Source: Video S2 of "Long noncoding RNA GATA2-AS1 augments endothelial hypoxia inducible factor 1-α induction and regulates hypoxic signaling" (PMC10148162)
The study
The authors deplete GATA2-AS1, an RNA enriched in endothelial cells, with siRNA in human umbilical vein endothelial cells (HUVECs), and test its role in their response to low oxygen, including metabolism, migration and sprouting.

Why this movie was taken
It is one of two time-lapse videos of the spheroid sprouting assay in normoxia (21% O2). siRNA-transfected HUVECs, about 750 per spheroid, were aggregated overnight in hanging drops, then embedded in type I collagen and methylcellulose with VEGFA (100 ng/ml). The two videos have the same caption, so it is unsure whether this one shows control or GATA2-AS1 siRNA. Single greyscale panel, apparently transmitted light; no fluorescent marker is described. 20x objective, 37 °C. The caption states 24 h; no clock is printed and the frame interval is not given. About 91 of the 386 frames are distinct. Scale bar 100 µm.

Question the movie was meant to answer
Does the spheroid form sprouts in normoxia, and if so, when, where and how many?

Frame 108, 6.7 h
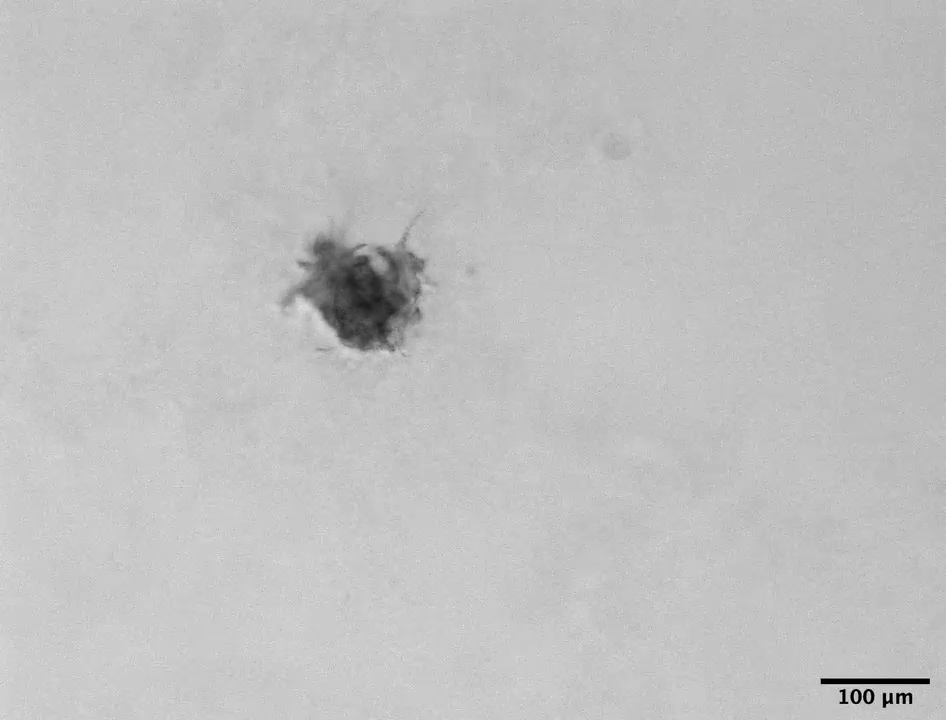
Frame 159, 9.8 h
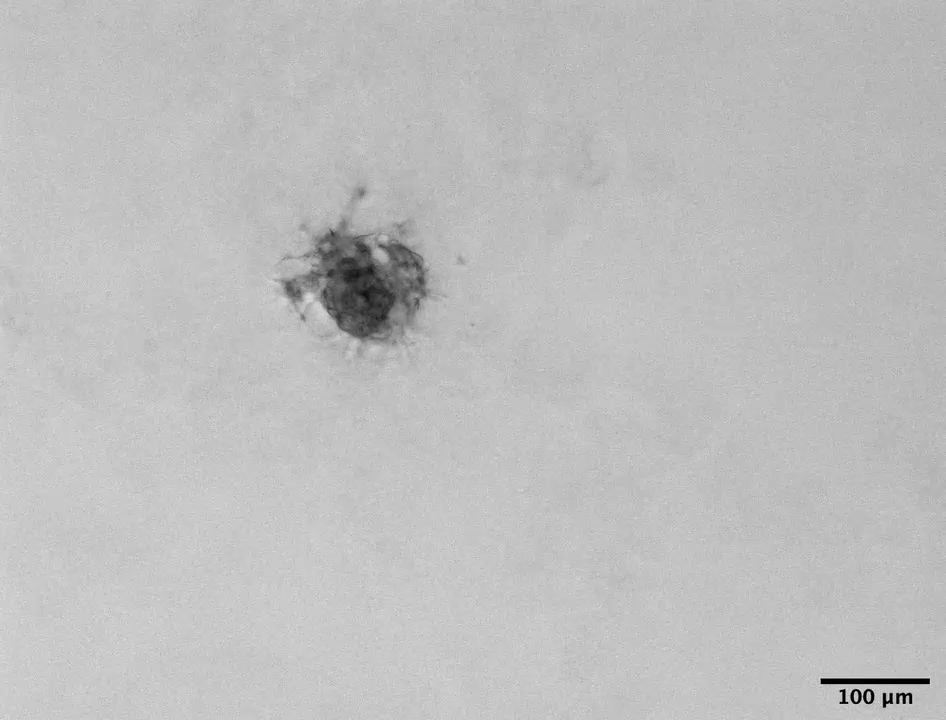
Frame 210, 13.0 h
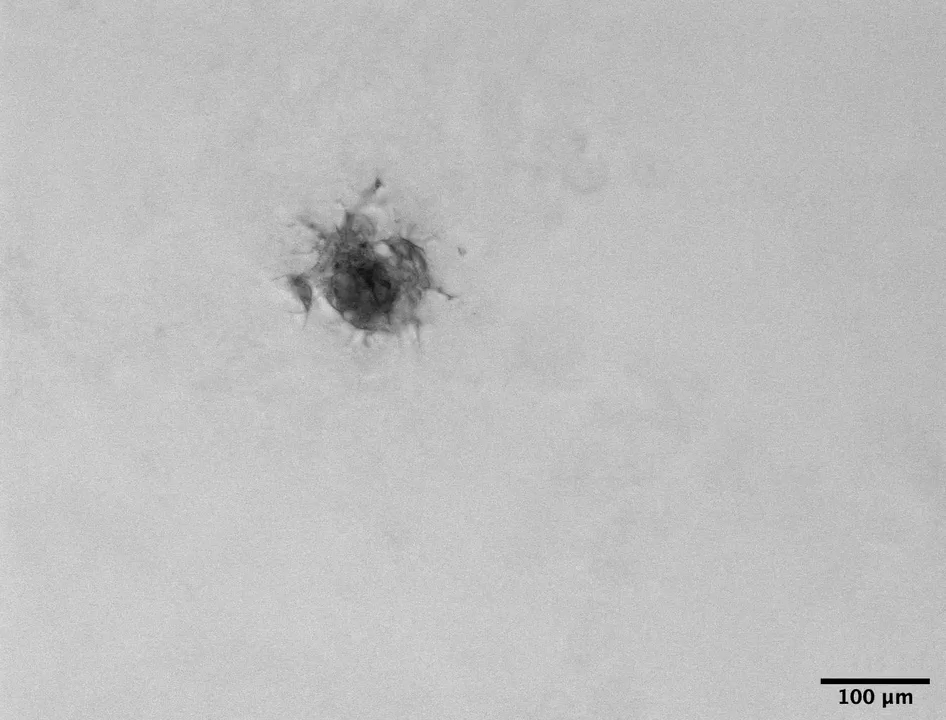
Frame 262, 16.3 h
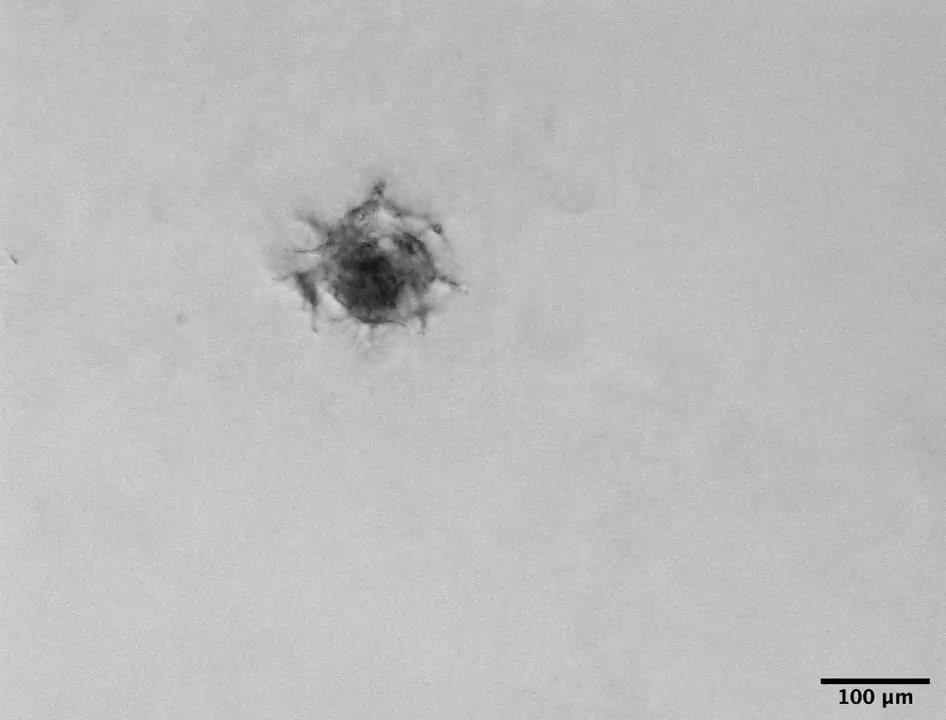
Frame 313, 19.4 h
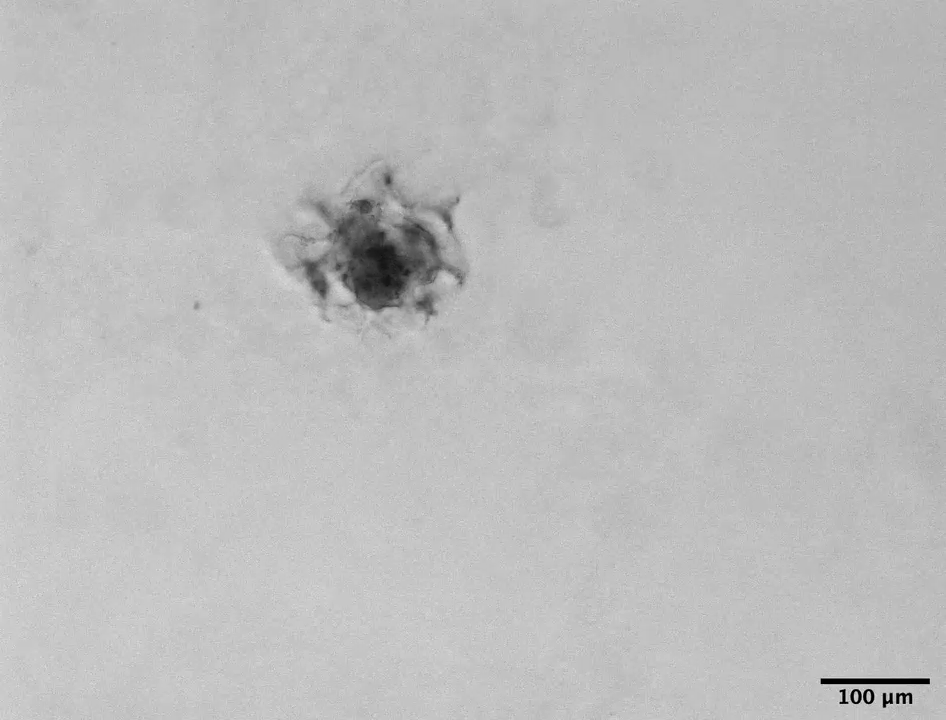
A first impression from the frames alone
Two neighbouring processes each point at a small body in the gel, and one seems to capture its body and draw it in. Seen: by about 11 h a straight process points toward a tiny dot lying just beyond its tip, and by about 13-13.7 h process and dot can no longer be clearly separated. The neighbouring process reaches the larger second fragment near 13.7 h, gains a terminal knob where the fragment was, and the knob then moves inward. Known: endothelial tips follow aligned, stiffened collagen and pull on it through integrins and myosin. Inference: the bodies may sit on taut fibres that guide the processes, or the cells may be catching debris or cell remnants as anchors. The notes describe only one capture; two alignments side by side make chance less comfortable, though two is still a small sample and one focal plane can create false contact.

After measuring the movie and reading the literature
Vessel-cell process meets debris as the gel contracts
A thin process from a clump of vessel-lining cells joined one small body in the gel as it moved inward, but two other bodies that no visible process touched, one of them on the far side, also moved inward faster at about that time, so a general contraction of the gel explains most of what looked like a catch.

What could not be tested comes first: depth, the nature of the bodies, and whether myosin drives the movement. Gel texture could not be tracked.

The contact with the larger body is real, in one event. The body sits in focus about 25 µm from the nearest tip until 13.4 h, is elongated toward the tip one image later, and looks continuous with the process by 13.9 h. It had been almost still relative to the spheroid for four hours (about -1 µm/h) and then moved inward some 12 µm in under two hours (-7.5 µm/h), whichever of four windows corrected the drift.

The timing given for the tiny dot is wrong. At 13.4-13.9 h it is still 20 µm or more from its process, and at 15.7 h still 10 µm. That makes it a control. Without visible contact it moves inward at -7.1 µm/h, starting within the same image or two. A third body, on the opposite flank with no process near it, also speeds up, from -2.6 to -5.7 ± 0.9 µm/h. So 3 of 3 bodies moved in faster and 1 of 3 was touched. Contraction of the shared gel explains this; sprout tips are known to pull collagen-bound beads.

Some measurements go against a purely uniform contraction. The third body starts later and speeds up only about twofold. The dot moves straight toward its own process tip, 21° away from the spheroid centre. Local pull by the processes, or filopodia too thin to see, may therefore add to the general movement.

Guidance is weakly supported. One process pointed at the dot within about 4° for two hours, then swung 17° away; the other was 22-28° off until just before contact. Random layouts give one such alignment in 11-23% of trials.

What became of the larger body is uncertain. At the joining site darkness rises three- to fourfold and a hollow, then round knob appears, which later travels along the process. A cell body or swelling fits better than the fragment alone, though they may have merged.

The other movie gave no capture: one body drifted in untouched, but three aggregates were fusing there, so it is a poor control. The paper counts sprouts only; Figure 7 and all supplementary figure captions contain nothing on this.

Verdict: a real contact during ordinary gel contraction; capture unproven. Z-stacks with beads in the gel, with and without myosin inhibition, would decide: towing predicts that the contacted body moves more than beads beside it.

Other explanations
1) Capture and towing of A by a filopodium (1 of 3 bodies). For: contact at 219-223 coincides with the step; elongation toward the tip; later path along the process; larger speed-up than C. Against: B matches A's speed without visible contact; C also speeds up. Filopodia below resolution could hold B, hardly C. About 20% as main cause of the step; may add to it. 2) A is a living fragment that extends to the sprout. For: tail toward the tip at 219. Against: no protrusion in the previous 5 h. About 15%, not exclusive. 3) The knob after 15.2 h is a cell body or process swelling, with the fragment lost or hidden. For: darkness rises 3-4 fold, round/hollow outline. Against: continuous site. About 55% for the late knob. 4) Processes guided to bodies by taut fibres. For: process 1 aligned with B within about 4° for two hours. Against: process 2 was 22-28° off; process 1 then swung 17° away; 11-23% of simulated layouts with 4-10 processes give such an alignment. About 10%. 5) Projection overlap at different depths: both sharp at 219-227, which weakens but does not exclude it. About 15%. 6) Registration error or stage drift: unlikely as main cause; windows agree, and C moves rightward while A and B move leftward in the same frames.

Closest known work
Nearest: PMC4763258 (opened, passages): collagen-bound beads are pulled toward protruding lamellipodia/filopodia of endothelial sprout tips, about 4 µm of matrix shrinkage in an hour. Same: embedded objects move toward sprouts. Differs: beads, confocal. Left as new: only that one process visibly joins one unidentified body during such a movement. PMC6946139 (opened, passages): displacements at sprout protrusions point to the sprout base, 1-6 µm, not synchronous; here A and B move together. PMC3496552 (opened, passages): tip-cell microvesicles in contact with filopodia in fixed fetal brain; differs: small vesicles shed by the tip cell. PMC5712531 (opened, passages): endothelial cells named as non-professional phagocytes. PMC4859537 (abstract only): HUVEC take up bacteria by a phagocytosis-like process. PMC3791455 (abstract only): macrophage filopodia hook bacteria. PMC4773852 (opening only): tumour spheroids orient collagen remotely.

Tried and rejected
Gel-texture displacement was rejected (registration error 0.85-0.97). A tracker for B locked onto the process after frame 249 and was replaced by positions read by eye. The S1 tracker after frame 189 was not used. A fourth body (D, far left) enters only at frame 249, too late for the test window; it then moves in at -3.3±0.2 µm/h, like C. The chance argument from two alignments was tested by simulation and not upheld: only one process was aligned before contact; that null assumes a ±60° spread. Measurements against my reading: C's later start and smaller rise, and displacement of B toward its own tip rather than the centre.

